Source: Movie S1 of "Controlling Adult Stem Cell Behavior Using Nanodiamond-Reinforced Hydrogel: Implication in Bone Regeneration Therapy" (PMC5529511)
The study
The authors mix nanodiamonds into a gelatin methacrylamide hydrogel meant for bone repair with human adipose stem cells. As an in vivo safety test, they place zebrafish embryos in embryo buffer with nanodiamonds (25 or 100 µg/mL) from 24 h post fertilization, and check morphology, hatching and heartbeat.

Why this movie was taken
It is one of four heartbeat movies (S1–S4) of the different groups, recorded after 48 h of treatment. The groups are untreated embryos, the two nanodiamond doses, and camptothecin 100 nM (positive control). The caption does not say which group S1 shows; the untreated control is possible from the order, but unsure. Single brightfield view of one zebrafish, with no fluorescent marker; genotype is not given. The picture appears to be filmed from a computer screen, so a mouse cursor and a fine screen pattern are visible. Many frames are repeats. No clock or scale bar; frame interval is not stated.

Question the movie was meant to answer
Does the heart beat in this embryo, and how fast and how regularly?

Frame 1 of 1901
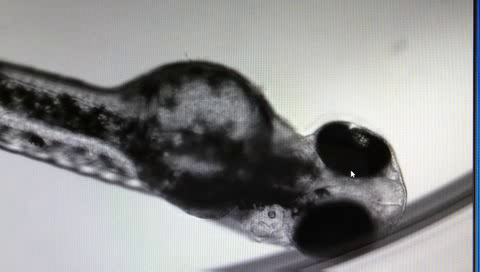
This is a zebrafish at about 72 h post fertilization (24 h plus 48 h of treatment), an age when the heart already drives blood through a closed circulation. In embryos of this stage, venous blood enters the atrium, passes to the ventricle and leaves through the outflow tract. Pacemaker cells at the venous inflow start each beat, and the impulse spreads through coupled cardiomyocytes, normally at about 2–3 beats per second. Oxygen still arrives largely by diffusion through the skin, so an embryo can survive for a while with a weak heart. The beat is therefore a direct readout of toxicity that survival alone could miss.

The embryo is out of its chorion, with a straight visible trunk and heavily pigmented eyes. The yolk that feeds it still bulges from the belly, its darkness coming at least partly from thickness and overlying melanophores. Behind one eye, a clear vesicle holding a small round body is probably the ear with an otolith. Melanophores line the trunk. The heart should lie under the throat, probably in the semi-transparent tissue between yolk and head, where I see no obvious large pericardial swelling. A single frame cannot show whether it beats; cyclic movement there, and any blood flow, will be the test.

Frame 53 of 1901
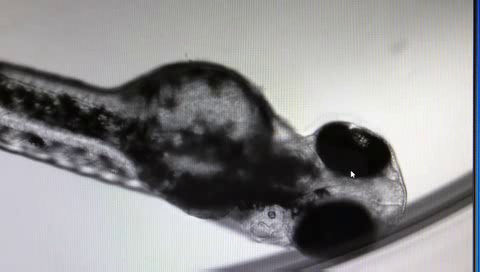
The heart is beating: the throat tissue between yolk and head, where the heart should lie, clears sharply and darkens again at least six times in this interval. The first clearing comes within the first few frames. Each swing changes the light through this patch by roughly a fifth, while yolk and mid-head stay almost constant. A chamber filled with red blood cells absorbs and scatters light, so each clearing fits a chamber emptying or its wall pulling away from the yolk. Each return fits refilling. In other work, the same brightness cycle in the heart region is used to count larval beats [PMC5944013].

The clearing is confined to a small triangle bounded by yolk, body wall and jaw, so neither a body twitch nor a brightness change of the whole picture explains it. Jaw or gill-arch movement is unlikely, because the tissue nearer the mouth does not take part. I cannot tell atrium from ventricle. Without a known frame interval, the rate cannot be given in beats per minute.

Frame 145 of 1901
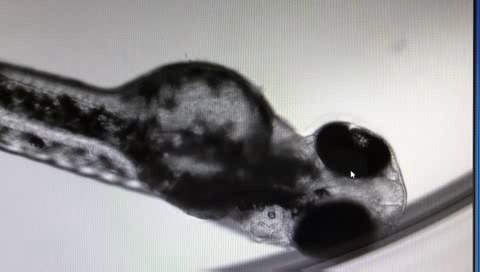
The heart keeps beating: the throat tissue in front of the yolk clears and darkens at least nine times in this interval, with no stretch in which it stays still. Eyes, otolith and yolk show no matching swing. The whole embryo, most of all its trunk, sinks very slowly by about one percent of its body depth, which looks like passive settling and is far too slow and smooth to cause the flicker.

In cardiomyocytes generally, each impulse lets in calcium that drives shortening, and calcium removal lets the chamber refill. Return from every clearing suggests that both phases work here. The clearings differ in depth, but the recording catches each fast beat at only a few phases, so uneven depth is not evidence of arrhythmia or weak strokes. Rate in beats per minute and treatment group remain unknown.

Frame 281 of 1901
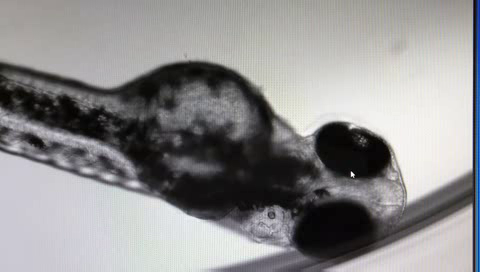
The heart continues to beat without a pause: the throat tissue between yolk and head clears and darkens at least a dozen times. Its swings look somewhat smaller than before in part of the interval, yet remain more than ten times larger than the variation in the neighbouring yolk. The smaller swings probably arise because the recording catches the fast beat between its extremes for a while. They do not show a weaker stroke.

No twitch of trunk, eyes or otolith accompanies the beat, and the trunk only goes on settling slowly, so skeletal muscle appears quiet. Rest or anaesthesia could explain that. The outline from yolk to head does not bulge, so pericardial fluid is not visibly building up. In zebrafish, such oedema often accompanies failing cardiac output, so its absence is mildly reassuring but does not prove normal pumping. I cannot resolve blood flow.

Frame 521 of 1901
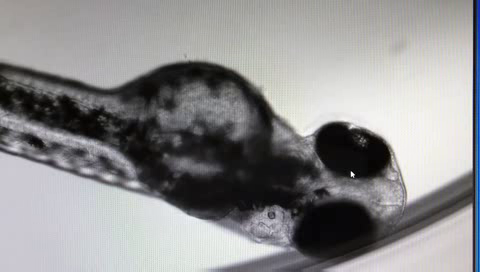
The heart beats steadily. The throat tissue against the front edge of the yolk clears and darkens at least 27 times, about once every eight recorded frames, and the clearings reach similar brightness. Such repetition needs continuing pacemaker drive and cardiomyocytes that relax fully between contractions. In embryonic zebrafish, contraction starts at the venous inflow, continues through the atrium and then passes to the ventricle [PMC3473062].

The tissue does not flicker as one piece. A deeper patch between yolk and head changes nearly opposite to the strip on the yolk, and the part nearer the head lags or leads by a smaller, constant fraction of the cycle. That fits two chambers filling in turn, or one heart swinging through the light path. I cannot choose between them. A fixed order of this kind is hard to explain by jaw movement.

The outline from yolk to head shows no growing pericardial oedema. The frame interval is unknown, so the rate cannot be put into beats per minute.

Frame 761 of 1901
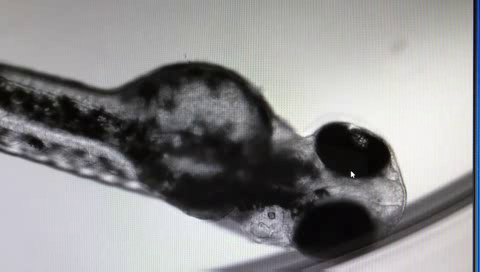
The heart keeps the same steady beat, clearing and darkening the throat tissue at least 24 times at nearly the same repeat rate as before. The strongest change stays in the narrow strip right against the front edge of the yolk. A moving wall could do this: when a chamber contracts, it could draw away from the yolk and leave transparent pericardial fluid in the light path. Emptying of blood from the chamber would look much the same, and I cannot name the chamber.

The eyes, ear and yolk show no flicker of this kind, so the change is local. The yolk-to-head outline has not bulged, so pericardial fluid is not visibly building up, as it often does in zebrafish when cardiac output fails. Nothing suggests a pause. The water around the embryo looks free of particle clumps, which gives no sign of settled nanodiamonds but does not by itself identify the group.

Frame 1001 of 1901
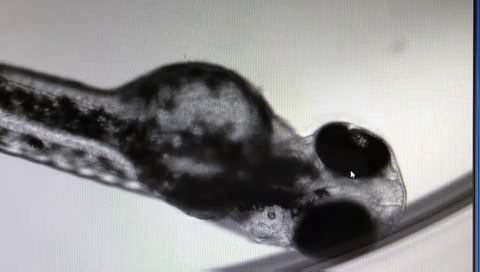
The heart continues to beat without interruption, and the throat tissue against the front edge of the yolk clears and darkens at least 27 times. Each clearing is followed by darkening within a few frames, which fits a chamber refilling with blood or its wall swinging back toward the yolk. This rapid return rules out slow fluid accumulation as the cause of the clear strip, because fluid would keep the space clear and push the outline outward.

The flicker stays confined to the throat, while the ear with its otolith, the eyes and the trunk show no matching movement. The embryo's slow settling has almost stopped. The yolk-to-head outline remains unswollen, so there is still no visible sign of worsening pericardial oedema, although pumping strength cannot be judged.

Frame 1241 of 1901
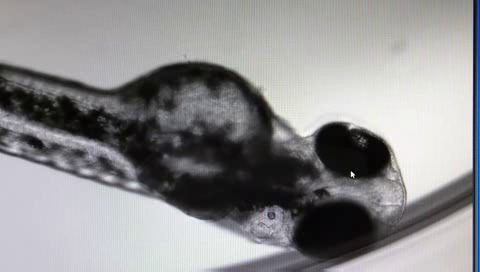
The heart keeps its steady rhythm: the throat tissue against the front of the yolk clears and darkens at least 23 times, and no stretch is still. The repeat rate stays within a few percent of its earlier value, so pacemaker drive is neither fading nor racing. The unequal depth of the clearings comes at least partly from where each fast beat is sampled, so it does not measure stroke strength. The eyes, otolith and yolk show no matching flicker.

A persisting beat does not by itself identify the treatment. Camptothecin, the positive control, stabilises topoisomerase I on DNA and prevents cells from replicating [PMC10547559], so a heart already built could probably keep contracting under it, perhaps at an altered rate. Steadiness can be read here, but comparison of absolute rates needs the true frame interval. The yolk-to-head outline remains without visible new swelling.

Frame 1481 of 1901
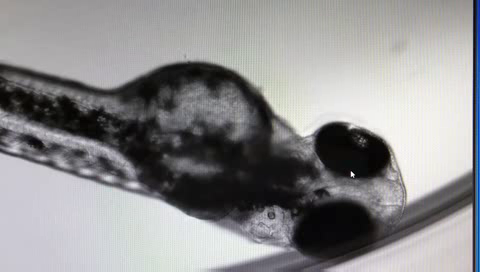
The heart keeps beating at the same steady pace, clearing and darkening the throat tissue against the front edge of the yolk at least 23 times with no pause. As before, the clearing is local, as expected if a chamber empties or draws its wall away from the yolk and then relaxes.

The trunk, eyes and otolith do not twitch. A beating heart in an otherwise still body is plausible because zebrafish pacemaker cells at the venous pole fire on their own [PMC3473062], whereas trunk muscle needs motor neurons. Rest, or light anaesthesia if used, could therefore silence swimming and spare the beat, although tricaine anaesthesia can suppress cardiac function [PMC13604212]. The yolk-to-head outline shows no new swelling.

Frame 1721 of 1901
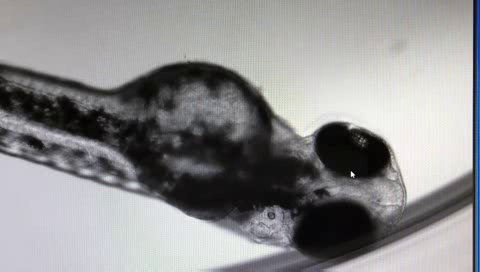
The embryo very probably flicks a pectoral fin once while its heart keeps beating. Around frame 1517 a thin, translucent flap with a fine rim unfolds from the flank beside the yolk, just behind the ear. It stands furthest out at frame 1521 and is folded back by about frame 1529, so the flick lasts only about one or two heartbeats. The flap stays attached at its base as it opens and closes, which fits a fin and makes drifting material unlikely. Fin muscles need motor neuron input, so at least this motor pathway works and deep anaesthesia is unlikely. In other work, larval fin movements exchange water near the body for breathing through the skin [PMC4097112].

The throat tissue clears and darkens at least 25 times, with the same rhythm before, during and after the flick, so the fin is not its cause. The trunk, eyes and otolith do not join in, which makes this an isolated fin movement and not a swimming bout.

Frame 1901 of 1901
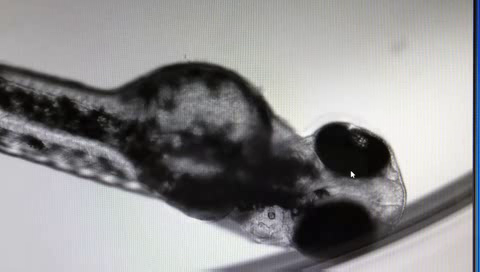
The heart is still beating as the movie ends. The throat tissue against the front edge of the yolk clears and darkens at least 20 more times, with no held contraction and no standstill. A short run of shallower swings about a third of the way through gives way to full ones, as sampling near the middle of a fast beat would produce. The fin-like flap does not reappear, and eyes, otolith, yolk and trunk show no matching flicker.

For the safety question, this embryo had a working pacemaker and a steady beat from start to finish, without visible new pericardial swelling, so neither arrest nor a long pause occurred. One early or dropped beat could still escape notice, and stroke strength is unmeasured. Beats per minute await the true frame interval. The hatched embryo in particle-free water would suit the untreated group, but this alone does not prove it.

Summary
In a zebrafish about 72 h post fertilization, contraction starts at the venous inflow, continues through the atrium and passes to the ventricle [PMC3473062]. Here the heart beats throughout. The throat tissue between yolk and head, where the heart should lie, clears and darkens again and again, while eyes, otolith and yolk show no matching flicker. This fits chambers that empty and refill, or a heart wall that swings in and out of the light path.

The first clearing comes within a few frames. The cycle then repeats through every interval, with at least 20 clearings in each stretch of 180–240 frames from frame 281 on. Swings look shallower in parts of frames 90–250 and around frame 1770, probably because of sampled phase, and they never stop. A pectoral fin very probably flicks out once, at frames 1517–1525, without disturbing the beat. The embryo, most of all its trunk, settles slowly by about three percent of its body depth, mostly in the first half. The yolk-to-head outline shows no new pericardial swelling by the end. With no clock, times can only be given as frame numbers.

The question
Does the heart beat? Yes. The flicker is local, present from start to finish and far above the variation of neighbouring tissue. Jaw movement is unlikely, because tissue nearer the mouth does not join in.

How regularly? Steadily: the average repeat rate wanders by only a few percent, and there is no pause as long as four cycles. One early or dropped beat could still be missed.

How fast? In recorded frames, the simplest reading is one beat about every 7.8 frames, or roughly 240 beats in the movie. The recording samples the beat sparsely and repeats pictures, so a faster beat of about six frames is not excluded. Beats per minute need the true frame interval, which is not stated. Other work finds about 171 per minute at 72 h [PMC13262856].

The sibling movies give some context. S2 shows scattered particles and S3 dense clumps around the embryo, while S4 shows an embryo still in its chorion. S1 shows a hatched embryo in clear water, so the untreated control is the likeliest group, though not proven. One embryo cannot show whether nanodiamonds are safe.

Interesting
The embryo in S4 shows a local heart flicker about every 25 recorded frames, some three times slower than here. If both files run at the same true speed, its heart is much slower. It is also unhatched with a large round yolk, so developmental delay could contribute as well as a direct effect on the heart. Confidence is moderate for the difference and low for its cause. Recordings with a clock, from several stage-matched embryos per group at one temperature, would test it.

Parts of the throat tissue change out of step in a fixed order, and a deeper patch is nearly opposite to the strip on the yolk. This could be atrium and ventricle filling in turn, or one swinging heart. Confidence is low. High-speed imaging of a cardiomyocyte reporter together with a red blood cell reporter would separate the two.

The fin flick implies working motor input and argues against deep anaesthesia. Confidence is fairly high that it is a fin, because the flap stays hinged to the flank. Touch-response tests with anaesthesia recorded would check the motor state.

